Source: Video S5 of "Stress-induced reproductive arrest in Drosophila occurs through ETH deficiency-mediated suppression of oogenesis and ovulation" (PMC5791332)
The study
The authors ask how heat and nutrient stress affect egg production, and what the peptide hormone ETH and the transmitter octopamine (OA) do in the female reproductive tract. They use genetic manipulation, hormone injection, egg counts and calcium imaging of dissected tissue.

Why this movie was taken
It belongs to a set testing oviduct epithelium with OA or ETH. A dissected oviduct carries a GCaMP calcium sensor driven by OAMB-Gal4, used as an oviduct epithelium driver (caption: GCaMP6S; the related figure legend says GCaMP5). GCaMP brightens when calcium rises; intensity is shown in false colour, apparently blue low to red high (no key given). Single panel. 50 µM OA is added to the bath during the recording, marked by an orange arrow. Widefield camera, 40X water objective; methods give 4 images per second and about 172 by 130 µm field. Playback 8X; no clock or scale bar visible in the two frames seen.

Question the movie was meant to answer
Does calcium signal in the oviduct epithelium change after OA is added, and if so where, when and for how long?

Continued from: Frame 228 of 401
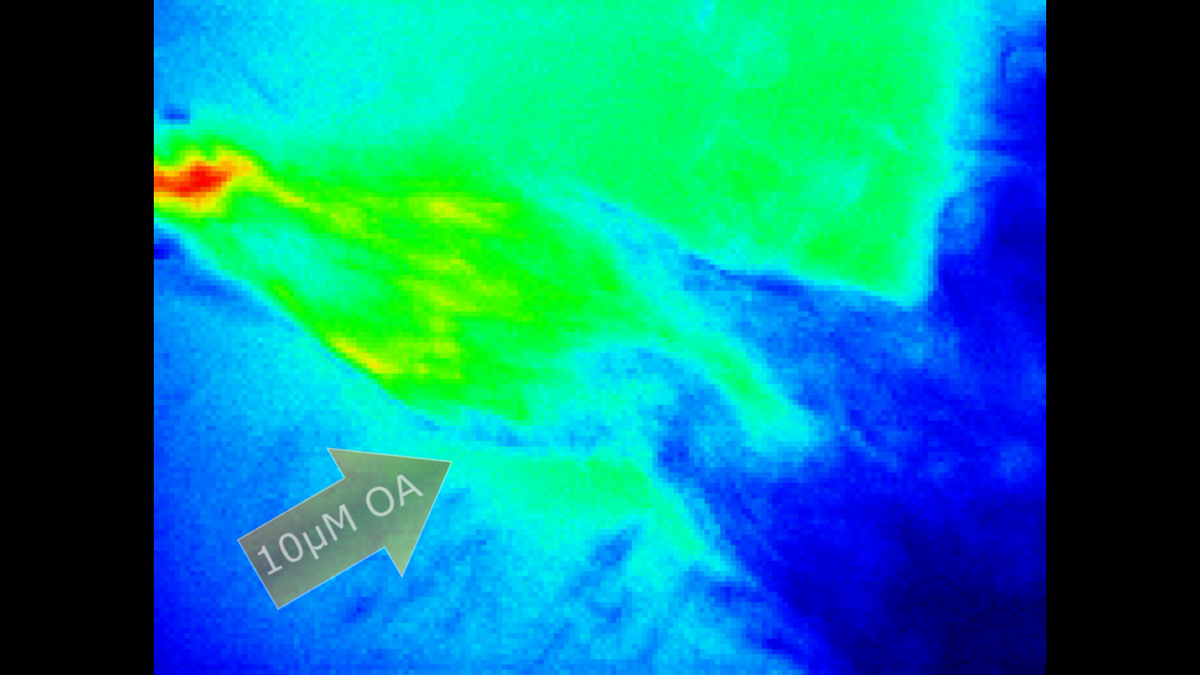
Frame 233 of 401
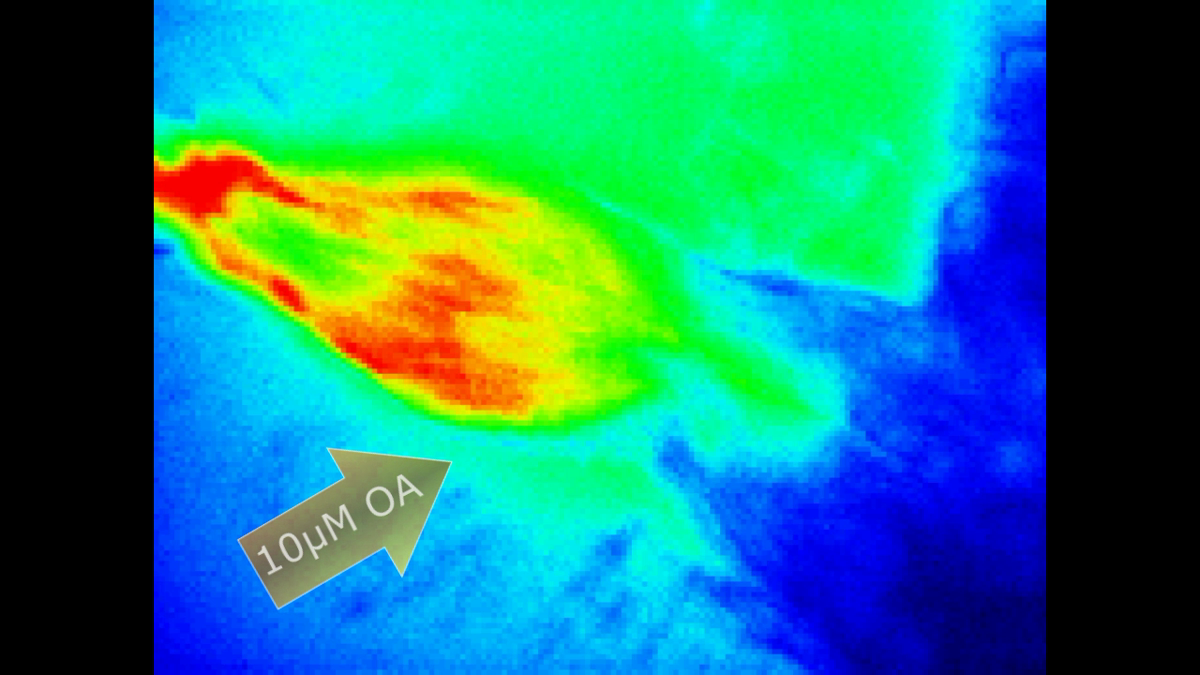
The oviduct wall is driving its calcium response much higher, about 1.5 seconds after the first rise if every image was kept, and it does so in two surges. In the first image GCaMP signal leaps along both edges and in the narrow arm, while the middle, which rose first, dips briefly. About half a second later the middle surges again, and the far end follows in the next image. Calcium thus reached the edges just after the middle, so the free edge's strength does not mean its cells met octopamine first; they probably respond more strongly, hold more sensor or overlap more in projection. The outward order may reflect spread through gap junctions, or cells at different depths meeting octopamine at slightly different times. The dip could be real clearance before a second release, or the middle shifting briefly out of focus.

The very bright spot and the strands leading from it rise too, so it probably contains responsive cells, not just dense sensor, although the display is near its maximum there. The narrow arm beyond rises less, perhaps from lower receptor or sensor levels. The broad sheet stays near baseline except beside the segment, where scattered light probably adds glow. The far end looks fuller, but newly bright cells could mimic a shape change.

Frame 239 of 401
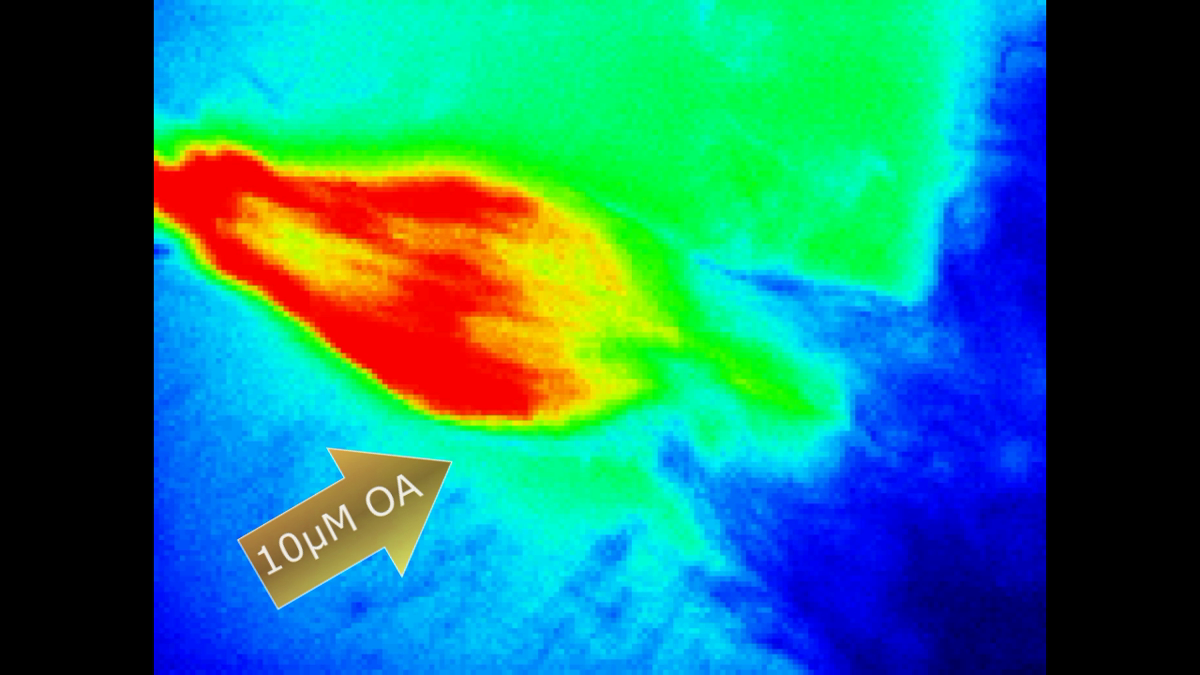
The oviduct wall keeps raising its cytosolic calcium, now about 3 seconds after the first rise if every image was kept, so release or entry still outpaces removal. After the two early surges, GCaMP signal climbs in smaller, even steps across the segment, including the weaker patch near the very bright spot and the far end. Octopamine is probably still accumulating at OAMB and sustaining IP3 production, perhaps with calcium entry from outside as stores empty; the sensor's own lag also stretches the rise.

The strongest zones along both edges and through the middle grow outward from where they already were, and no separate front crosses the tissue. The staggered order was therefore confined to the onset, and the whole wall now rises together from unequal sensor or receptor levels. The free edge now saturates the display, hiding any peak there. The narrow arm gains only slightly, and the broad sheet stays flat. The outline holds, with no visible contraction or relaxation.

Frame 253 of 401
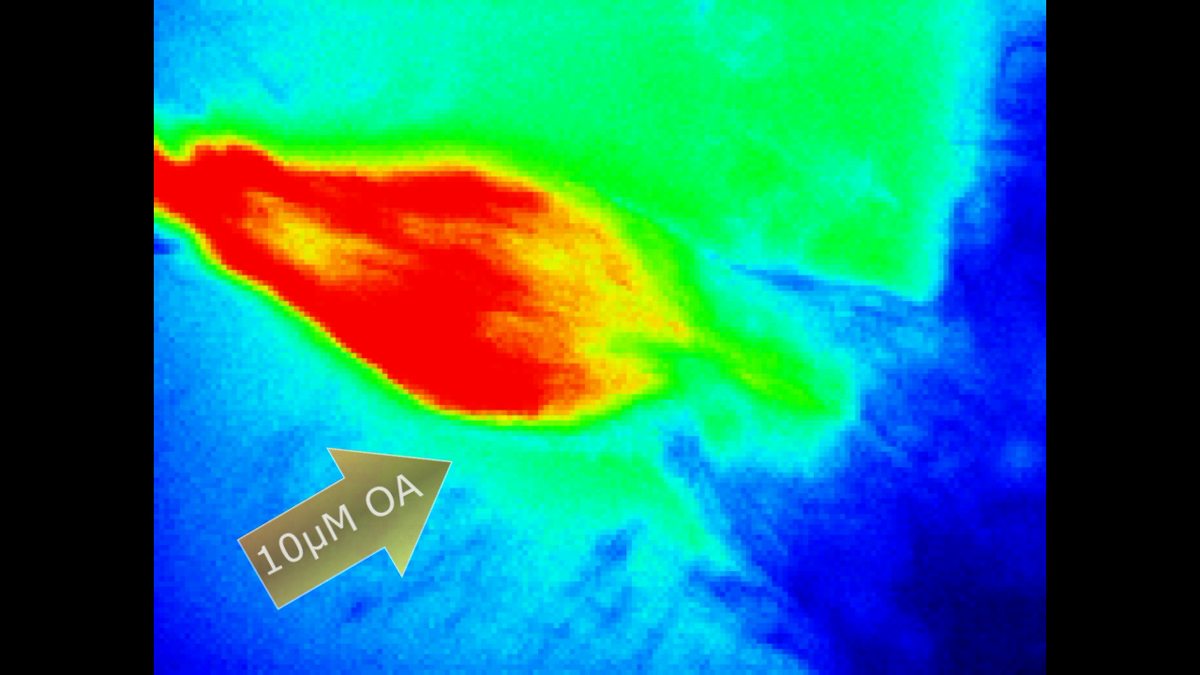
The oviduct wall has carried its calcium rise to a high plateau, about 6 seconds after onset if every image was kept. GCaMP signal climbs through the first second or so, as the strongest zones in the middle and along the free edge merge, then changes little. It does not fall back, so release plus entry probably now roughly matches removal by pumps. Sustained OAMB signalling with calcium entry could hold that balance, although slow sensor decay and the saturated display could hide a peak or an early decline. The weaker patch and far end also settle higher, while the narrow arm gains little.

Over the same seconds the whole segment begins to creep along its long axis toward the narrow arm, by about 1.5 µm. The very bright spot, the far end and the arm travel together, with the adjoining edge of the broad sheet close behind, while the background streaks stay nearly put. Before octopamine the tissue drifted slightly the other way, so this is a new movement. A pull from muscle beyond the field, or bath flow after the addition, could cause it. The fading label does not show that octopamine was washed out.

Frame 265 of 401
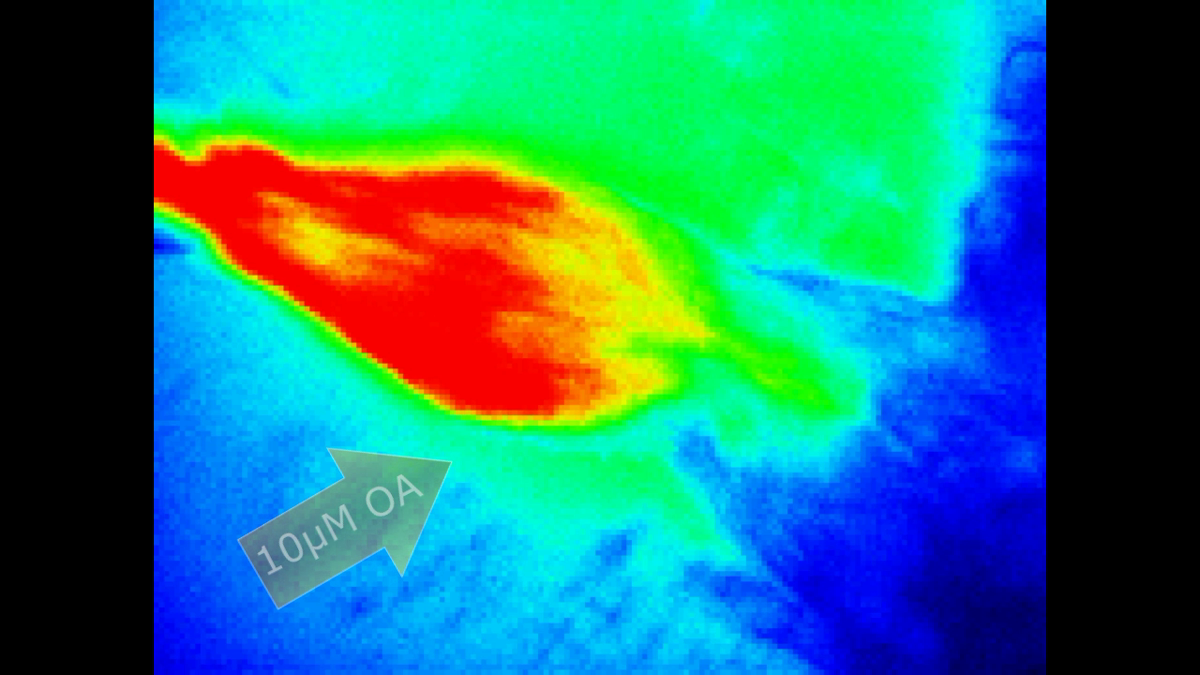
The oviduct wall holds its calcium plateau, now about 9 seconds after onset if every image was kept, so release plus entry still roughly balances removal. GCaMP signal keeps the same strong zones and the same weaker patch near the very bright spot, and no cells begin oscillating. Only the far end has slipped by a few per cent of its rise. With octopamine presumably still in the bath, continued OAMB signalling probably sustains the plateau, though display saturation could hide a slow decline in the strongest zones.

The whole segment also creeps another 2.5 to 3 µm along its long axis toward the narrow arm, from the bright-spot end to the arm alike. The attached sheet's edge moves along, while background streaks stay put. The oviduct's own muscle is circular, with no lengthwise fibres (PMC1526757), so it could narrow or widen the tube but hardly drag it lengthwise. Muscle beyond the field may be pulling or yielding: octopamine strengthens contractions of the ovary's sheath and is reported to relax the oviduct (PMC2650798), though contractions of the lateral oviduct are reported too (PMC10917510). Bath flow or drift remains possible.

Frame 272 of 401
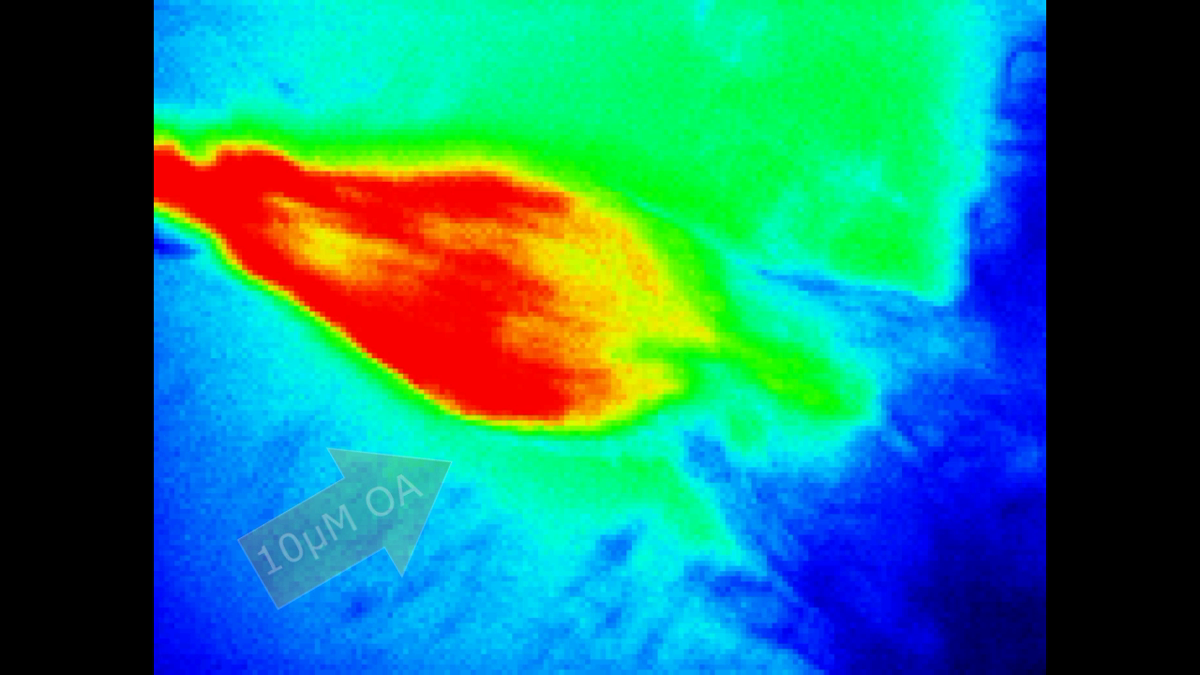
The oviduct wall is just leaving its calcium plateau, about 11 seconds after onset if every image was kept, as removal begins to edge ahead of release plus entry. GCaMP signal keeps its strong zones along the edges and through the middle, but their saturated area shrinks by about 8%, and the middle folds and far end fall slightly even when followed as they move. The weaker patch near the very bright spot has not fallen. The start of decline would fit stores emptying or OAMB desensitising; tissue sliding through focus could add to it, and saturation hides the strongest cells.

The whole segment keeps creeping toward the narrow arm, by roughly another 1.5 µm at about the earlier pace, and its internal folds, bright-spot end and arm move together. Such steady travel without narrowing or shortening fits a pull from tissue beyond the field, or bath drift, better than a contraction of this wall. Whether octopamine-driven muscle supplies the pull remains a guess.

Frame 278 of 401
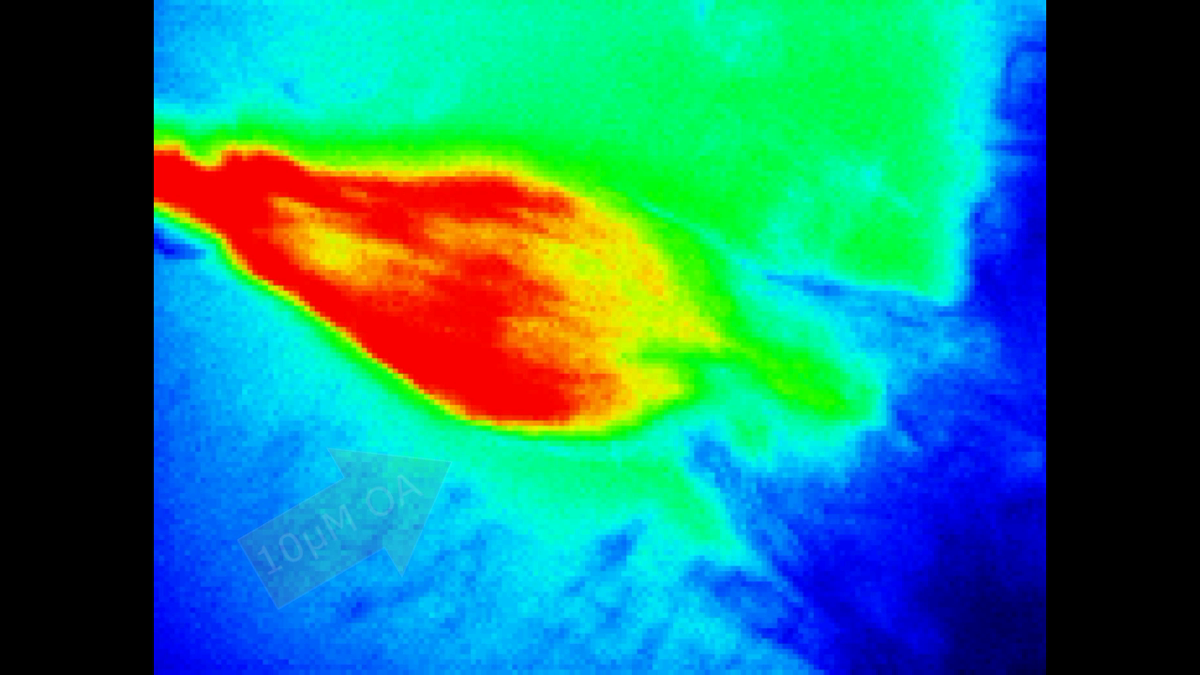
The oviduct wall keeps its calcium high, about 12 to 13 seconds after onset if every image was kept, so octopamine has produced a sustained response rather than a brief spike. GCaMP signal stays strongest along both edges and through the middle, but the slow decline continues: the saturated zones lose about another 8% of their area, and the unsaturated folds and far end slip a little further, with no cells dropping out or oscillating. Following the same folds as they travel gives the same fall, so sideways movement does not explain it, though a change of focus could still contribute. Pumps edging ahead as OAMB signalling or calcium entry weakens would produce such a gradual, shared loss.

The segment creeps on by about another 1 to 1.5 µm toward the narrow arm, carrying its folds and weak patch with it. Its length holds and it does not narrow, so high epithelial calcium still comes without visible contraction of this wall.

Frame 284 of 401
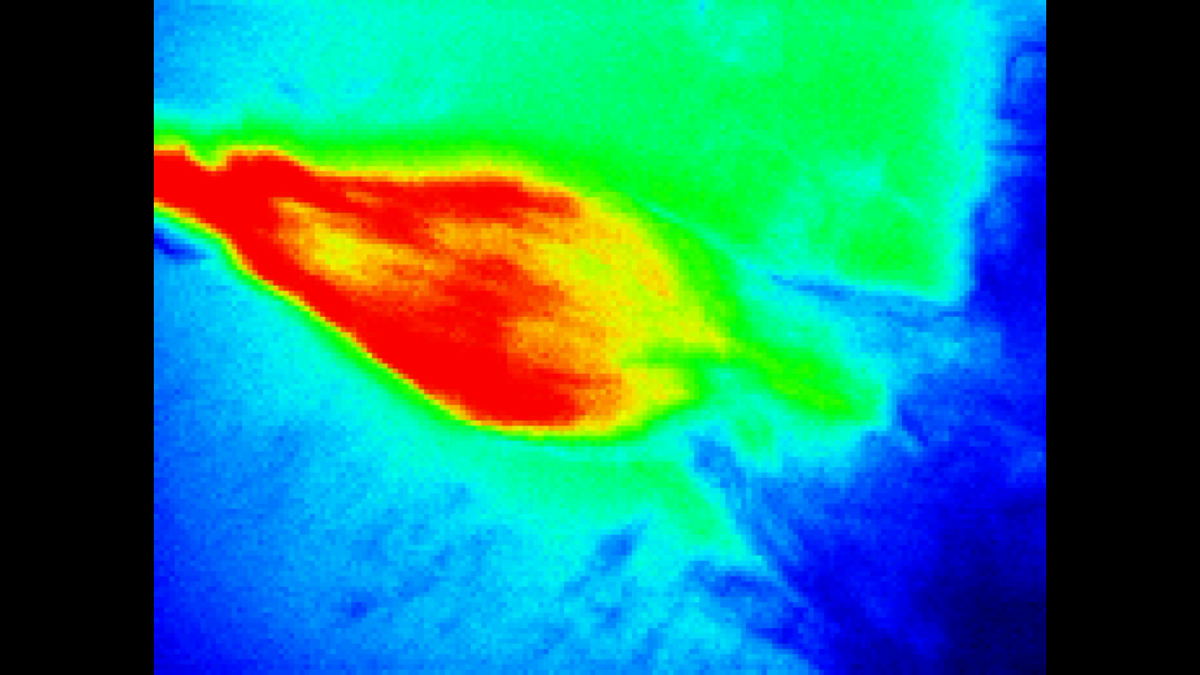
The oviduct wall still holds most of its calcium rise, about 14 seconds after onset if every image was kept, but the decline is now clear: the saturated zones of GCaMP signal have lost about a quarter of their peak area. The edges, middle streaks and weaker patch keep their relative strengths, so cells are falling together rather than switching off in turn. IP3-sensitive stores alone would probably struggle to hold calcium this high, so entry from outside, perhaps through store-operated channels, may be slowing the fall. Nothing here tests that.

A lasting rise could matter downstream: earlier genetic work found that epithelial OAMB works through the calcium-dependent kinase CaMKII to support ovulation (PMC2650798), and sustained calcium would favour its activation. The segment creeps another 1 to 1.5 µm toward the narrow arm without narrowing; if anything it is about 1 µm wider than at the plateau, so there is still no visible contraction of this wall. The addition label has now faded completely, which does not indicate washout.

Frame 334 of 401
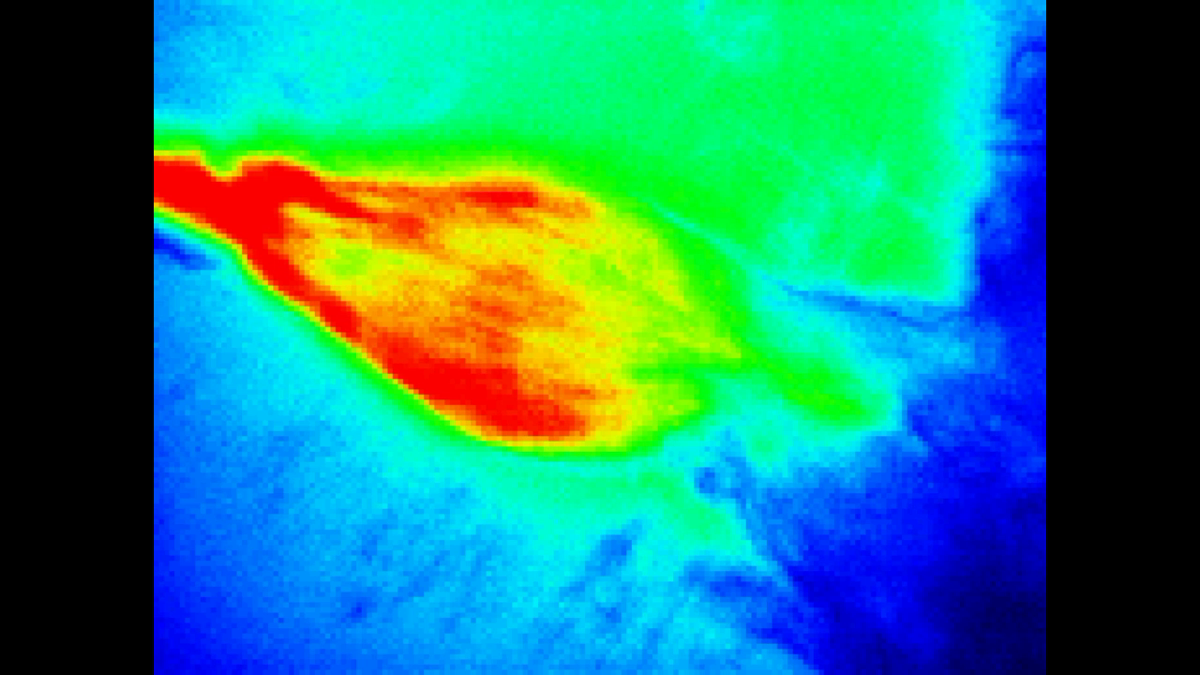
The oviduct wall's cytosolic calcium has fallen well below its plateau, about 26 seconds after onset if every image was kept, so removal stays ahead of release plus entry. GCaMP signal fades gradually through the middle folds, the weaker patch and the far end. The saturated zones along both edges shrink to about half over this interval and break up, with no sudden drop or oscillation. The fall happens across the wall with its folds still recognisable, while the broad sheet holds and the narrow arm slips only slightly, so bleaching or defocus alone is a poor explanation. OAMB desensitisation or emptying stores probably weakens the supply while pumps keep clearing calcium. Signal remains well above baseline, so some OAMB drive or calcium entry probably persists.

The segment also widens, from about 53 to 56 µm across, as its free edge moves outward relative to the bright-spot end and the arm. Falling signal would make it look narrower, so the widening is real. It may mean that the circular muscle is relaxing, or that fluid is filling the lumen, but a flattening or rotating tube would look similar. The lengthwise creep adds only 2 to 4 µm over these 12 seconds, slower than before.

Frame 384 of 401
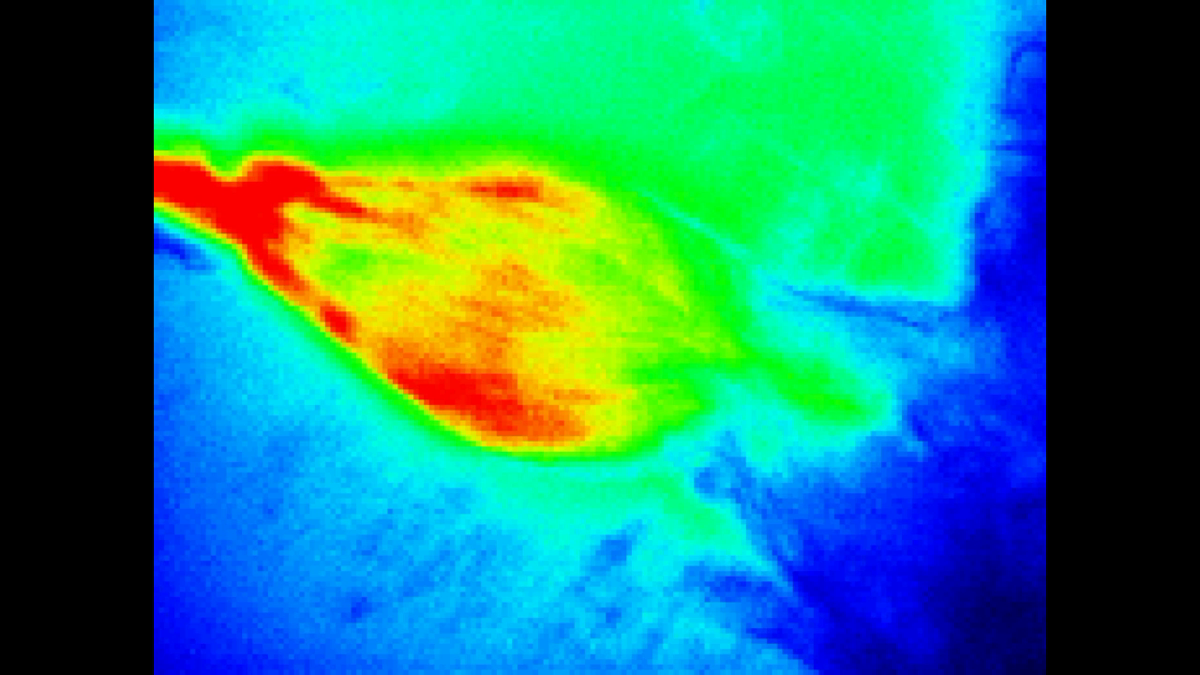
The oviduct wall keeps clearing calcium slowly, about 39 seconds after onset if every image was kept, yet it remains well above its resting level. GCaMP signal falls through the middle folds and the weaker patch, while the saturated zone on the free edge thins and its margins drop below the display limit. The zones shrink back toward the places that were strongest during the rise, as expected if cells decline together from unequal levels rather than switching off in turn.

The lengthwise creep has almost stopped, so movement through focus now explains the loss even less well. GCaMP sensors usually decay within a second or so, so this slow fall probably reflects the cells themselves: OAMB signalling fading by desensitisation while some calcium entry continues. The very bright spot stays saturated, so its decline cannot be judged. The wall is still widening, by about 1.5 to 2 µm more, as the free edge keeps easing outward while the bright-spot end and the arm hold their places. Widening and travel are therefore separate movements, and only the widening continues, as slow relaxation of the circular muscle or filling of the lumen would predict.

